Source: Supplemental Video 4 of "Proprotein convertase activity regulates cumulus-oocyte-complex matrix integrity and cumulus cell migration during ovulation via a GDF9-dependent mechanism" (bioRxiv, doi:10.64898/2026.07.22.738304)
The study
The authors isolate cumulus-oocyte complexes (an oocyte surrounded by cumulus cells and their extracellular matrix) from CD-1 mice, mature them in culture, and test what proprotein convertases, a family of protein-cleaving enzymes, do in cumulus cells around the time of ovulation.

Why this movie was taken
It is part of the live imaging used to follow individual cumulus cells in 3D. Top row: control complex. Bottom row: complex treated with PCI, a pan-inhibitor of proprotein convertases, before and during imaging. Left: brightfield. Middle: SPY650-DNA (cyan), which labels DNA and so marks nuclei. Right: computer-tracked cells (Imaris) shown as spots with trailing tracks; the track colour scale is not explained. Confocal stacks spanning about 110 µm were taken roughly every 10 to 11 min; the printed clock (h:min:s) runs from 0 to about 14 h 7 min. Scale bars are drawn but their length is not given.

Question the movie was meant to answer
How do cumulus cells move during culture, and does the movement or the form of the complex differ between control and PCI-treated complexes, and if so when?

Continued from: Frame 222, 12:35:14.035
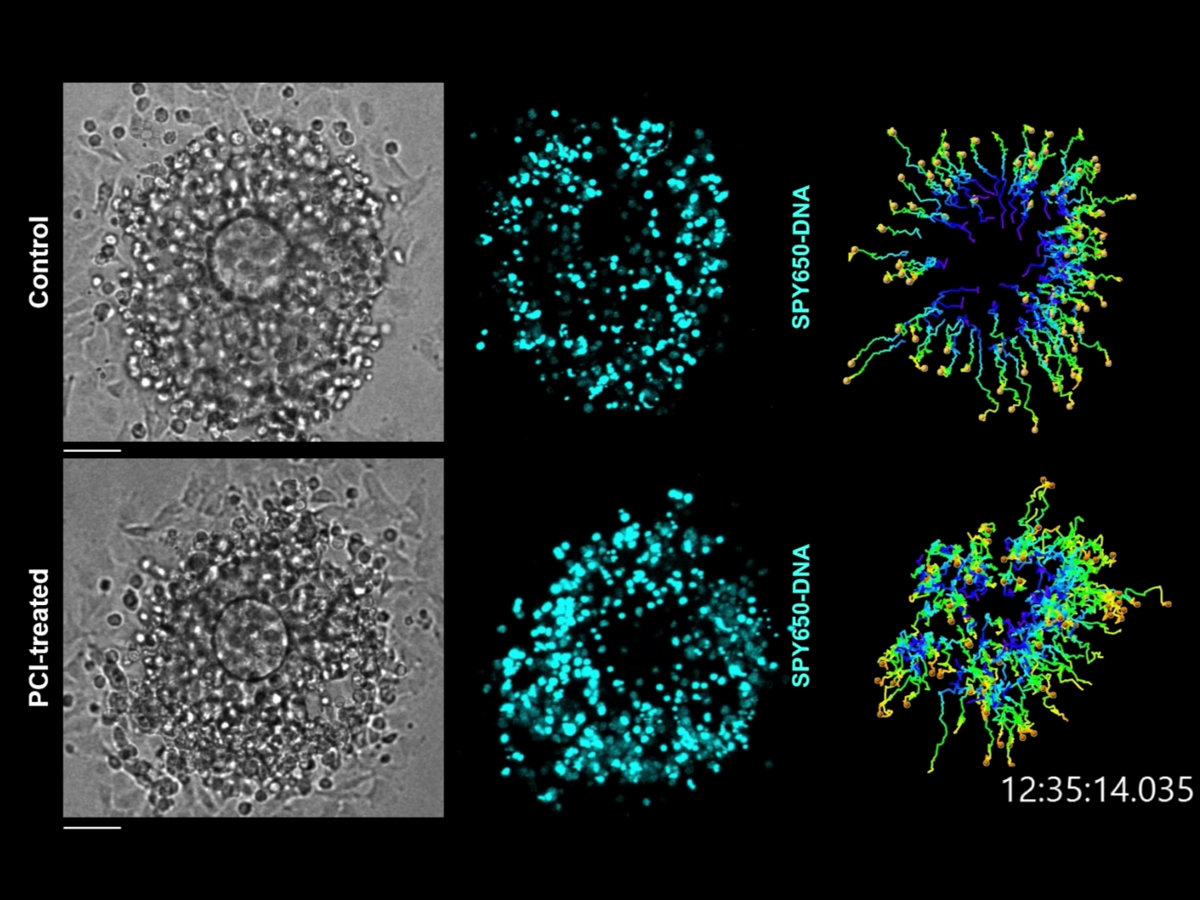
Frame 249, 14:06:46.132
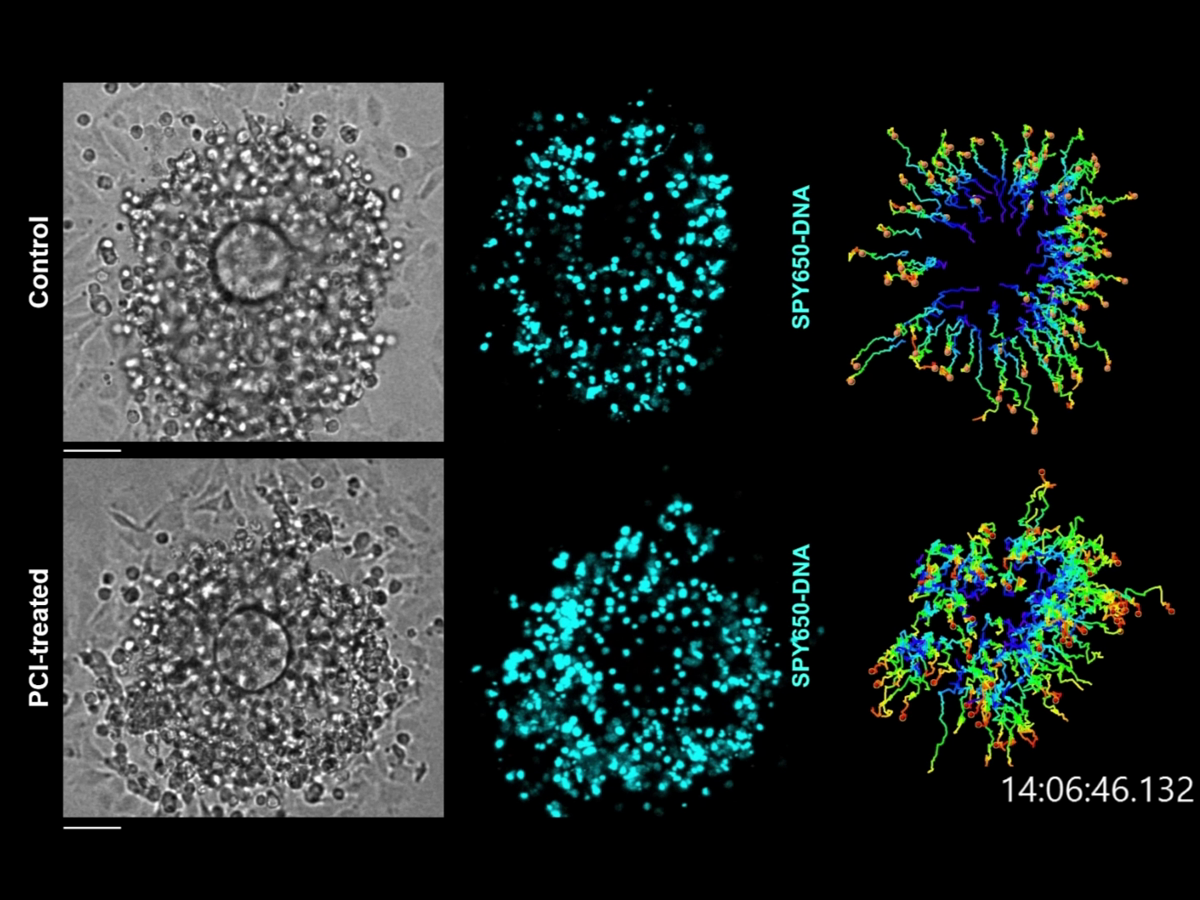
The control coat has settled at its plateau: tracked cells gain almost no outward distance over 90 minutes, the SPY650-DNA nuclei keep their spacing, and rounded cells stay held around a clear oocyte, as expected of a matrix that has stopped swelling.

The PCI-treated coat is still remodelling, but now by coming apart more than by expanding. Its nuclei move outward only slightly and scatter across the inner border, blurring the ring, while tracks add short, bent ends. The gap near the upper pole enlarges through the interval into a cleft, and a compacting clump of cells there is drawn away, still joined to the main mass by a strand of cells. Over the same time the oocyte and the mass around it shift away from that pole by about a sixth of the oocyte's diameter, fastest in the last 20 minutes, while flat cells on the dish stay put. This fits a weakly cohesive coat recoiling from, or being pulled by, adherent cells; tension is not measured. The long-lived gap on the lower flank closes by about 13 h 56 min as the mass moves.

Overall, PCI spared protrusion and outward spreading in this complex, which came later than in the control and ended in a loss of continuity. With one complex each, this remains a suggestion about convertase function.

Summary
Cumulus cells surround the oocyte and, after an ovulatory stimulus, are known to secrete and crosslink a hyaluronan matrix that pushes them apart while they also become adhesive and motile. Both complexes began compact. By about 3 h, edge cells had extended protrusions and nuclei had cleared from over the oocyte, more cleanly outward in the control. Control cells then moved outward on fairly straight radial paths at a steady pace until about 8 h 41 min, consistent with matrix swelling. Movement fell to about a third of that pace by 10 h 43 min and nearly stopped by 12 h 35 min. Rounded cells then stayed spaced around the oocyte, beyond which flattened cells covered the dish.

PCI-treated cells also protruded, flattened and spread. Their outward movement was slower and less directed before about 4 h 47 min, matched or exceeded the control's between 6 h 39 min and 8 h 41 min, and continued after the control had slowed. Gaps opened in this coat from about 10 h 23 min, and by 14 h 7 min a clump was separating from it. PCI therefore seems to delay outward dispersal and weaken late cohesion more than it affects protrusion or expansion as such.

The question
The movie answers this partly. Control cells moved outward, radially and fairly persistently, then settled. PCI-treated cells moved outward too, but later and after a less directed start. Between 2 h 54 min and 4 h 47 min nuclei moved outward by about 12% of their distance from the centre in the control and 6–8% with PCI; between 8 h 41 min and 10 h 43 min the figures were about 3% and 8%. The kinked look of the PCI tracks overstates the later difference, because trails keep their early steps. Nuclear spacing and the total area covered ended similar. Form differs late: at 14 h 7 min the control is coherent and evenly spread, while the treated coat is ragged and partly split. The study's parallel cultures in wells point the same way for form: PCI-treated complexes expand to about 11 h, then several examined closely lose their compact outline and scatter by about 14.5–16.5 h, while examined controls stay coherent to about 16 h. They do not test the early delay. One complex per condition here, partial tracking and no matrix label leave the cause open.

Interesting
1. Two cell states coexist: rounded cells within the coat and flattened cells on the dish, in both conditions. They may reflect matrix retention versus adhesion. The shapes are clear, but their origin is less so, since few labelled nuclei match the flat fringe. In rat complexes a matrix metalloprotease inhibitor reduces cumulus cell migration (PMC11473928), yet flat cells spread here despite PCI. Sparse membrane labelling, imaging at the dish surface and a non-adhesive dish would separate crawling from swelling.

2. Nuclei clear from over the oocyte in both complexes, by about 1 h 54 min in the control and 2 h 24 min with PCI, before most of the expansion. Cells may release early from the zona, or the coat may slump under gravity. The clearing is visible; its cause is uncertain. Imaging the projections crossing the zona, with the complex embedded in soft gel, would help.

3. The PCI-treated coat breaks up after expanding, with gaps on several flanks, a cleft, and an oocyte shifting away from the detaching clump while flat cells stay put. Its matrix may lose cohesion late, so that traction from adherent cells tears it; I hold the mechanism with low confidence. Live hyaluronan labelling, a viability dye, a non-adhesive dish and inhibitor added at different times could test it.

